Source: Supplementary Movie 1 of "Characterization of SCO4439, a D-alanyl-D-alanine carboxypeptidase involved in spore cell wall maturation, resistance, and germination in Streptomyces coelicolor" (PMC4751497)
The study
The authors examine SCO4439, a gene encoding a D-alanyl-D-alanine carboxypeptidase, an enzyme that acts on cell wall (peptidoglycan) precursors. They compare the wild type, a transposon insertion mutant, and mutants given back an intact or altered copy of the gene, filming spores as they germinate on agar medium.

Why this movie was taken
It is the wild-type reference for the other strains' movies. Spores on solid GYM medium were inverted in a dish and kept at 30 °C. Single panel, greyscale, unstained, imaged on a confocal microscope in interference contrast mode; there is no fluorescent marker, so brightness reports only optical contrast. The methods state one image every 10 min, for up to 12 h, after an initial incubation of about 6 h (a figure cites times from 5 h); whether the 30 frames of this file keep that interval is not stated. No clock or scale bar is visible in the frames supplied.

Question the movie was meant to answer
How do the size, shape and appearance of a wild-type spore, and anything connected to it, change over time?

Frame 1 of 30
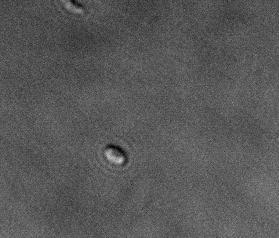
The central cell is a wild-type *Streptomyces coelicolor* spore that has not yet visibly germinated: it is a compact, smooth-edged ovoid with no germ tube. A second object is cut off by the field edge; it is a narrow curved band with a blunt inner end, so it may be part of another spore's flank or a hypha from a neighbour that has already germinated, and one frame cannot decide. No hyphae lie in the agar between them.

From other work, such a spore is a dormant compartment with a thick peptidoglycan wall, a hydrophobic coat and stored trehalose. Water and nutrients restart its metabolism; it loses refractility, swells, then sends out one or more germ tubes (PMC5693915). These grow at the tip, where DivIVA-based complexes direct insertion of new peptidoglycan, and later branch into a mycelium. D-alanyl-D-alanine carboxypeptidases remove the terminal D-alanine from peptidoglycan stem peptides, limiting the pentapeptides available as donors for 4-3 cross-linking (PMC12402492). SCO4439 could therefore affect how readily the wall yields to swelling and outgrowth; this strain, with the gene intact, sets the normal course.

After roughly 5–6 h on medium, the spore is probably already hydrated and metabolically active, and may have begun swelling, but one frame without a scale cannot show that. Its bright and dark flanks are interference-contrast shading, so they do not reveal internal compartments.

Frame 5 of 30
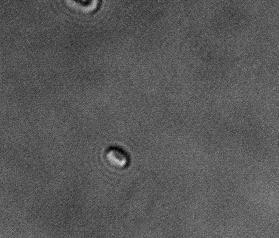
The two wild-type cells are at different stages. The object cut off by the field edge is an actively growing hypha, so its parent spore, out of view, has already germinated: its free tip advances by roughly a quarter of a spore length per frame, curls round, and leaves the field by frame 4, so that a U-shaped bend remains. The band keeps a near-constant width and its older part moves only slightly, as expected if wall is added at the tip and the wall behind it has set; swelling of a round spore would not produce a travelling end.

The central spore has no germ tube and keeps a smooth ovoid outline, but that outline becomes about a tenth larger in area over this interval, at nearly unchanged contrast. The step is small and focus may contribute, yet it is what early swelling would look like. In other work, spores swell as water enters and trehalose falls, before any tube appears (PMC5693915); turgor probably stretches a wall that hydrolases are loosening. Spores of one strain commonly germinate asynchronously (PMC6414726), so the central spore's lag is not evidence of a defect.

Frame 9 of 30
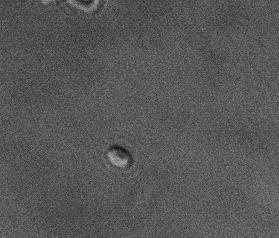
The central wild-type spore is still in its pre-emergence phase: it has no germ tube, but its outline grows slightly further, by about 5% in area, and looks a little broader. That continues the earlier trend and fits slow swelling. Its interference contrast weakens late in the interval. Germinating spores do lose refractility as they take up water, but the neighbour's hypha fades at the same time, so a focus change is at least as likely, and it could also account for part of the apparent widening.

The newer sign of activity is beside the neighbour's bent hypha, where a small rounded body faintly enters the field and is clear by now. Field drift does not explain it, since the bent hypha has not moved further into view. It is probably the tip of another hypha or branch from the same neighbour; their connection, if any, is hidden.

The bent hypha itself keeps its shape and shifts only with the field, as expected of wall that has set after the tip has passed.

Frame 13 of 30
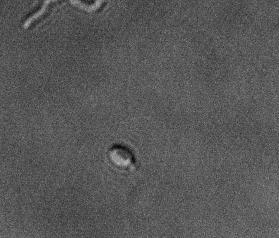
The central wild-type spore now appears to be germinating. A small knob projects from one end, at a corner that had sharpened just beforehand, and the body has become broader again before it, bringing its outline to roughly a fifth larger in area than at the start. The knob is probably an emerging germ tube: turgor pushes out a locally weakened patch of wall while the growth machinery, in other work marked by a DivIVA focus on the spore envelope (PMC3297577), begins inserting peptidoglycan there. Swelling therefore probably preceded emergence, though a focus change could account for part of it. With only one frame of protrusion, persistence and further extension must confirm the tube.

The neighbour is well ahead. The small body I left open last time is a filament tip; it has extended at a fairly steady pace, about a third of a spore length per frame, keeping a nearly constant width, as expected of polarised tip growth rather than swelling. The bent hypha next to it barely changes; the origin of both remains out of view.

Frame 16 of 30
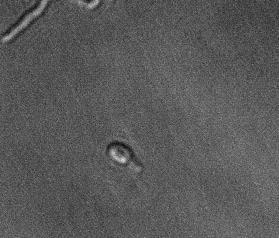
The central wild-type spore has committed to outgrowth. The knob I flagged as provisional persists and becomes a short, blunt germ tube, barely changing at first, then lengthening over the last two frames until its tip has advanced by roughly a third of a spore length. The spore body does not enlarge meanwhile, so expansion is now concentrated at one pole. That fits polarised growth: turgor drives the tip forward while new peptidoglycan is probably inserted there, and the rest of the wall holds its shape. The slow start may be the time needed to assemble the tip machinery, though a tube growing partly out of focus would look similar. The darker patch within the spore could reflect changing contents, but focus could also cause it.

The neighbour's filament advances by almost a spore length, at least twice as far, keeping its width. An established tip, probably supplied by a longer stretch of cytoplasm, therefore outpaces this new one. The curved band beside it shifts only with the field.

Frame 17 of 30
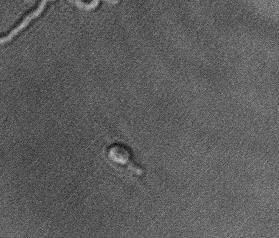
The central wild-type spore keeps its growth confined to the one germ tube, which advances only slightly here, by perhaps a tenth of a spore length, within what a focus change could mimic. The tube now stands out as a narrow stalk with a blunt end, clearly slimmer than the rounded spore, and the spore body does not enlarge. A young tip is probably still building up its wall-synthesis machinery, drawing on the spore's own cytoplasm and reserves. The darker patch I noted inside the spore is paler and less sharply bounded, so it still cannot be read as a lasting change in contents.

The neighbour's filament has carried its tip out of the field, so it is still extending, but its rate can no longer be measured. More of the bent hypha and a small body beside it now show at the edge; the field has shifted slightly that way, so this need not be new growth.

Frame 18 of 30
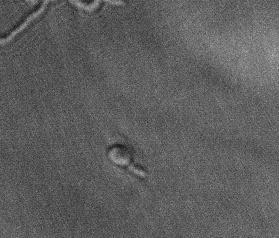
The central wild-type spore is still channelling its growth into the single germ tube, whose tip advances by roughly 0.15 of a spore length beyond the slight shift of the field. That is still small enough for focus to contribute, but it continues the trend of the last few frames. The tube is straight and near-uniform in width, meeting the rounder spore at a narrow neck, and the spore body does not enlarge. New wall is therefore probably being inserted mainly at the tip while the older spore wall resists turgor.

The small body beside the neighbour's curved band has lengthened by about a quarter of a spore length, more than drift explains. This strengthens the case for growth that I left open last time: it is probably another hyphal tip or branch, though its origin is hidden. The visible stretch of the long filament keeps its place and width, as expected of mature wall behind a growing tip.

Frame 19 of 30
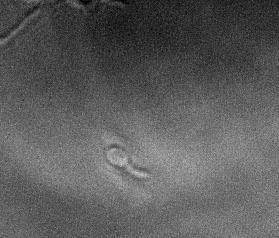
The central wild-type spore keeps extending its single germ tube, and the tube is no longer straight: it leaves the spore on its earlier course, then curves so that its outer part runs at a shallower angle. Relative to the spore, the tip has advanced by roughly a fifth to a quarter of a spore length, slightly more than in the last interval, though focus changed and blurs the exact end. The bend probably reflects a tip that has shifted its direction of wall insertion, as happens when the growth zone is slightly off-centre or the tip meets resistance from the agar; a tilted tube coming into focus could exaggerate it.

The spore body stays the same size, so expansion remains polar. Its more even outline and paler interior come with a contrast change across the whole field, and so do not show wall remodelling or loss of contents. The neighbour's hyphae show no clear growth beyond the field's shift.

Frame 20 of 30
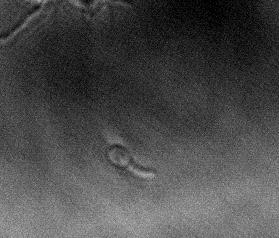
The wild-type spore keeps building its single germ tube, which is now about one spore length long. Relative to the spore, the tip has advanced by about 0.15–0.2 of a spore length, close to the previous step and larger than those just after emergence, though weak contrast blurs the exact end. The bend I described persists with a better-defined tube edge and end, which makes a real curve more likely than a focus artefact. The older part of the tube keeps its course while the tip extends along the new, shallower heading, as expected if wall is added mainly at the apex and the wall behind it has set.

The spore body does not enlarge. The faint pale blur at its opposite pole, already present before, is not distinct enough to call a second germ tube.

The small body among the neighbour's hyphae projects slightly further than field drift explains, consistent with modest tip growth.

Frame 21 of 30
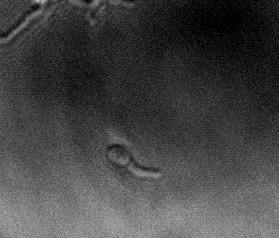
The wild-type spore's germ tube keeps lengthening at about the pace of the last two intervals. Its tip has advanced by about a fifth of a spore length relative to the spore, roughly twice the step size just after emergence, so the apex is gaining speed gradually; weak contrast leaves each single step uncertain. All the new length lies on the shallower heading and keeps the tube's width, while the bend stays near the spore. This supports apical wall insertion, with the older tube wall already set. The spore body still does not enlarge, so it probably serves mainly as a source of cytoplasm and reserves for the tip.

The pale blur I placed at the opposite pole now looks more like a band along the spore's flank, which makes it a weaker candidate for a second germ tube; an optical fringe or out-of-focus material is possible.

Among the neighbour's hyphae, a short projection about half a spore length long now stands out from the bend of the curved hypha, where only a faint trace was visible before. It is probably a new side branch, although the field was so dim in the last two frames that growth and improved visibility cannot be separated. The other projecting tip advances by perhaps a tenth.

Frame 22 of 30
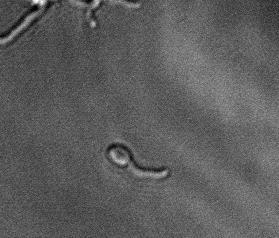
The wild-type spore's germ tube advances by roughly another quarter of a spore length and is now close to one and a half spore lengths long. Sharper focus may add a little to this step, but it continues a gradual speed-up since emergence, probably as the tip's wall-synthesis machinery becomes established. The newest stretch turns slightly further in the same sense as the earlier bend, so the apex is still adjusting its heading while the older tube and the spore body hold their shape.

The pale band along the spore's flank has gone with the focus change, so it was probably optical and not a second germ tube.

Among the neighbour's hyphae, one projecting tip extends by about a quarter of a spore length. The short, round-ended side projection is now clear, probably a branch, but has barely lengthened. A very bright compact body, first faintly visible over the last two frames, also now lies against the long filament at the field edge. It could be a hypha rising out of the agar plane or part of another cell; nothing here identifies it.

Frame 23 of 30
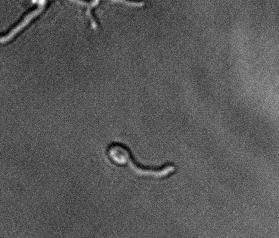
The wild-type spore's germ tube advances by roughly a quarter of a spore length again, so its tip is now moving two to three times as fast as it did just after emergence. That makes a gradual acceleration after the slow start more convincing than a brief fluctuation in focus. The tube now approaches two spore lengths, and its newest stretch turns more sharply in the same sense as the earlier bends, while the older tube and spore body keep their shape. Steering therefore appears to happen at the apex, probably because wall insertion there is slightly asymmetric or because the agar deflects the tip. The bends then remain as the wall behind the tip sets.

The neighbour's short side projection, which barely lengthened last time, now extends by about 0.15–0.2 of a spore length, against the field's slight shift. This strengthens its reading as a young, growing branch. The other projecting tip advances by a similar amount, so several apices are active in that mycelium.

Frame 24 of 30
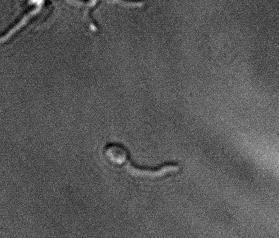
The wild-type spore's germ tube keeps growing at its recent pace but changes course. Its tip advances by roughly a quarter to a third of a spore length relative to the spore, a fourth similar step, bringing the tube to about two spore lengths. The newest stretch levels out and bends back against the earlier turns, giving the tube a shallow S. A fixed lopsidedness of the apex, which would keep turning the tip one way, is therefore less likely; wall insertion probably shifts around the apex, or the agar redirects it, though defocus blurs the last part of the tip. The earlier bend stays in place behind it, as expected of set wall, and the spore body does not enlarge.

The neighbour's young branch and other projecting tip show little extension beyond the field's shift. With focus also altered, that cannot distinguish a pause from slow growth.

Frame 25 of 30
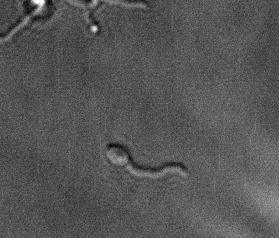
The wild-type spore's germ tube keeps growing while its apex steers further round. Relative to the spore, the tip advances by roughly a third of a spore length, slightly more than in the steps before, taking the tube to nearly two and a half spore lengths. The new stretch curves decisively in the sense opposite to the earlier bends, so the reversal I saw beginning last time is real and not just a blurred tip. The apex has therefore changed heading without slowing detectably, probably because wall insertion shifted to one flank or the agar deflected it. The older curves stay in place behind it, consistent with set wall.

The spore body does not enlarge; its flatter, paler interior comes with a focus change and does not show emptying.

Among the neighbour's hyphae, the side branch moves only with the field, while its round end has become steadily brighter over the last few frames. Its apex may be turning out of the focal plane, so that it is seen nearly end-on, which would hide its extension; a swollen tip is another possibility. The other projecting tip gains perhaps a tenth of a spore length, too little to be sure of growth.

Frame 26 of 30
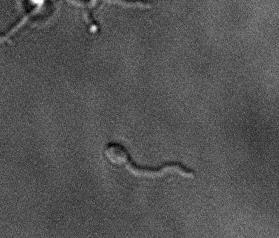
The wild-type spore's germ tube keeps extending while its apex changes heading again. Relative to the spore, the tip advances by roughly a quarter to a third of a spore length, in line with recent steps, bringing the tube to a little over two and a half spore lengths. The newest stretch levels out after the steep turn I described last time, so the tube now has a wavy course. Repeated reversals without clear slowing fit an apex whose wall-insertion zone shifts from side to side, or one deflected by the agar. The earlier bends stay in place and the spore body does not enlarge, as expected if growth is confined to the tip.

Among the neighbour's hyphae, the projecting tip gains up to about 0.2 of a spore length against the field's slight shift, though its end is faint. The side branch still shows no growth. A tiny spur now appears beside the long filament; it could be a new branch, but one faint appearance cannot exclude a focus effect.

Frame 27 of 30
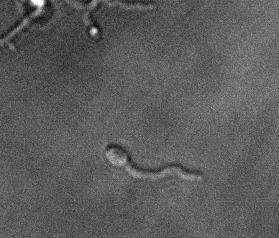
The wild-type spore's germ tube keeps growing at its tip. Relative to the spore, the apex advances by roughly 0.3 of a spore length, in line with the recent pace, so the tube is now nearly three spore lengths long. The newest stretch runs flatter than the descending part just behind it, another small change of heading at the apex. The earlier waves keep their form and the spore body does not enlarge, so the wall behind the tip appears to resist turgor while insertion probably continues at the apex.

In the neighbour's mycelium, the tiny spur beside the long filament has lengthened to a distinct short projection, by about 0.2 of a spore length beyond the field's shift. That makes a new lateral branch much more likely than the focus effect I left open. In other work, such branches arise where DivIVA foci assemble along the older hyphal wall; no marker shows that here. The round-ended side branch moves only with the field, and the other projecting tip gains at most a tenth of a spore length.

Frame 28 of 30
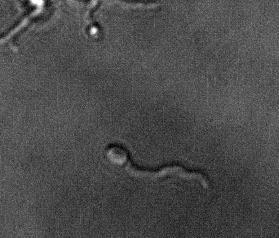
The wild-type spore's germ tube keeps its pace but turns sharply. Its tip advances by roughly a third of a spore length relative to the spore, and the new stretch bends steeply away from the flat heading I described last time. The tube is now slightly over three spore lengths. This abrupt turn starts right where the tip was, while the earlier waves and the spore body hold their shape, so steering again appears confined to the apex. Wall insertion has probably moved to one flank, or the agar has deflected the tip.

Among the neighbour's hyphae, the projecting tip gains about 0.2 of a spore length, and the new lateral branch perhaps 0.1, with a focus change making the latter uncertain. The older side branch moves only with the field, and its compact end is brighter again. That steady brightening through several focus changes fits an apex growing out of the focal plane better than a passing focus effect, though it does not prove it.

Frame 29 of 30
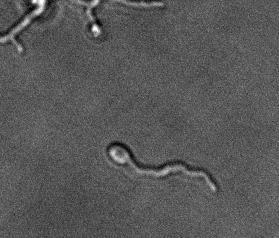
The wild-type spore's germ tube now holds its heading and advances by a third of a spore length or slightly more relative to the spore, though sharper focus may add a little, bringing the tube to about three and a half spore lengths. The new stretch runs nearly straight on from the steep turn I described last time, so the apex has settled, at least briefly, on that course. The bend and earlier waves persist and the spore body does not enlarge, consistent with wall insertion at the tip and a set wall behind it.

In the neighbour's mycelium, the young lateral branch gains about 0.1 of a spore length, and its attachment to the long filament is now distinct, which makes true branching the clear reading. The other projecting tip gains at most a tenth or slightly more. The older side branch still moves with the field; its bright end looks slightly elongated, but the focus change prevents calling that growth.

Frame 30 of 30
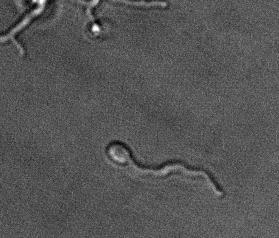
The wild-type spore's germ tube is still elongating at its apex as the movie ends. Relative to the spore, the tip advances by roughly a third of a spore length, taking the tube to nearly four spore lengths. Most of the new stretch continues the steep course, but its very end turns slightly flatter, so the heading I called settled may already be shifting again. The older waves persist and the spore body does not clearly enlarge, consistent with set wall behind an apex that probably inserts most of the new peptidoglycan.

The neighbour's young lateral branch gains about another 0.2 of a spore length, and the other projecting tip about 0.15. The older side branch moves only with the field, and the slight elongation of its end did not persist.

Over the movie, this wild-type spore showed a lag with modest swelling, slow emergence, then gradually faster polar growth through one unbranched tube. Its tip ended at about the pace the neighbour's filament had shown earlier, as if the apex had matured. No second germ tube was visible; in other work, *S. coelicolor* spores form one or two (PMC5693915).

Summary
A wild-type spore restarts growth behind an old peptidoglycan wall, swells modestly, then pushes out a germ tube. From other work, turgor drives expansion while DivIVA-based complexes direct new wall to the tip; no marker shows either here. The central spore stayed tubeless through frame 12, while its outline grew by roughly a fifth in area. A knob appeared at one end by frame 13; swelling then levelled off and growth became polar. The tube became a distinct stalk by frame 17 and reached about one spore length at frame 20. Its tip sped up gradually, from about 0.1 spore length per frame in frames 13–17 to 0.2 in frames 18–21, 0.25 in frames 21–24 and about a third in frames 24–30, when the tube reached nearly four spore lengths. Earlier bends kept their form, as expected if growth is apical and the wall behind is set. If frames are 10 min apart, emergence came about 2 h into a total of 4 h 50 min; add roughly 5–6 h for time on medium. A neighbour had already germinated: one of its hyphal tips grew through the field edge in frames 1–3, a second filament entered by frame 9, a side branch appeared around frames 20–22, and a lateral branch grew during frames 26–30.

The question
The spore body enlarged slowly before emergence (compare frames 1 and 12) and did not clearly enlarge afterwards through frame 30. Softer focus may exaggerate the swelling, but it also shows between frames of similar contrast. The strong shading gave way to a more even outline and flatter interior at times, but these fluctuate with focus, so refractility loss is not established. The connected structure changed most: one narrow, unbranched germ tube emerged near frame 13, curved from frame 19 and became a wavy filament nearly four spore lengths long (frames 17, 21, 26 and 30). No second tube was visible. The movie answers clearly for shape and outgrowth, but only partly for size, appearance and timing, given one complete spore, no scale and an unconfirmed interval.

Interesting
First, the germ tube accelerated gradually, by about three- to fourfold, to roughly the speed of the neighbour's established filament (about a third of a spore length per frame in frames 10–16). In other work, established tips extend at a nearly constant speed (PMC3297577). The young apex may need time to accumulate its machinery, or more cytoplasm may come to feed it. I am confident of the speed-up, though focus affects single steps; the cause is a guess. Tracking DivIVA–GFP and tip speed in many spores would test it.

Second, the apex reversed its heading repeatedly (frames 24–28) without clear slowing. This argues against a fixed lopsided growth zone; a wandering zone or agar obstacles remain possible. I am confident of the turns, not the cause. Fluorescent D-amino acid labelling, with growth in agar of different stiffness and in microfluidic channels, could separate these.

Third, the neighbour's older side branch nearly stopped lengthening after about frame 24 while its end grew steadily brighter through several focus changes, as other tips grew and a new branch arose. The tip probably turned out of the focal plane; arrest, perhaps through competition between apices, or a swollen tip remain possible. My confidence is low; z-stacks with a tip marker would decide. A very bright body beside the long filament, seen from about frame 20, is likewise unidentified.

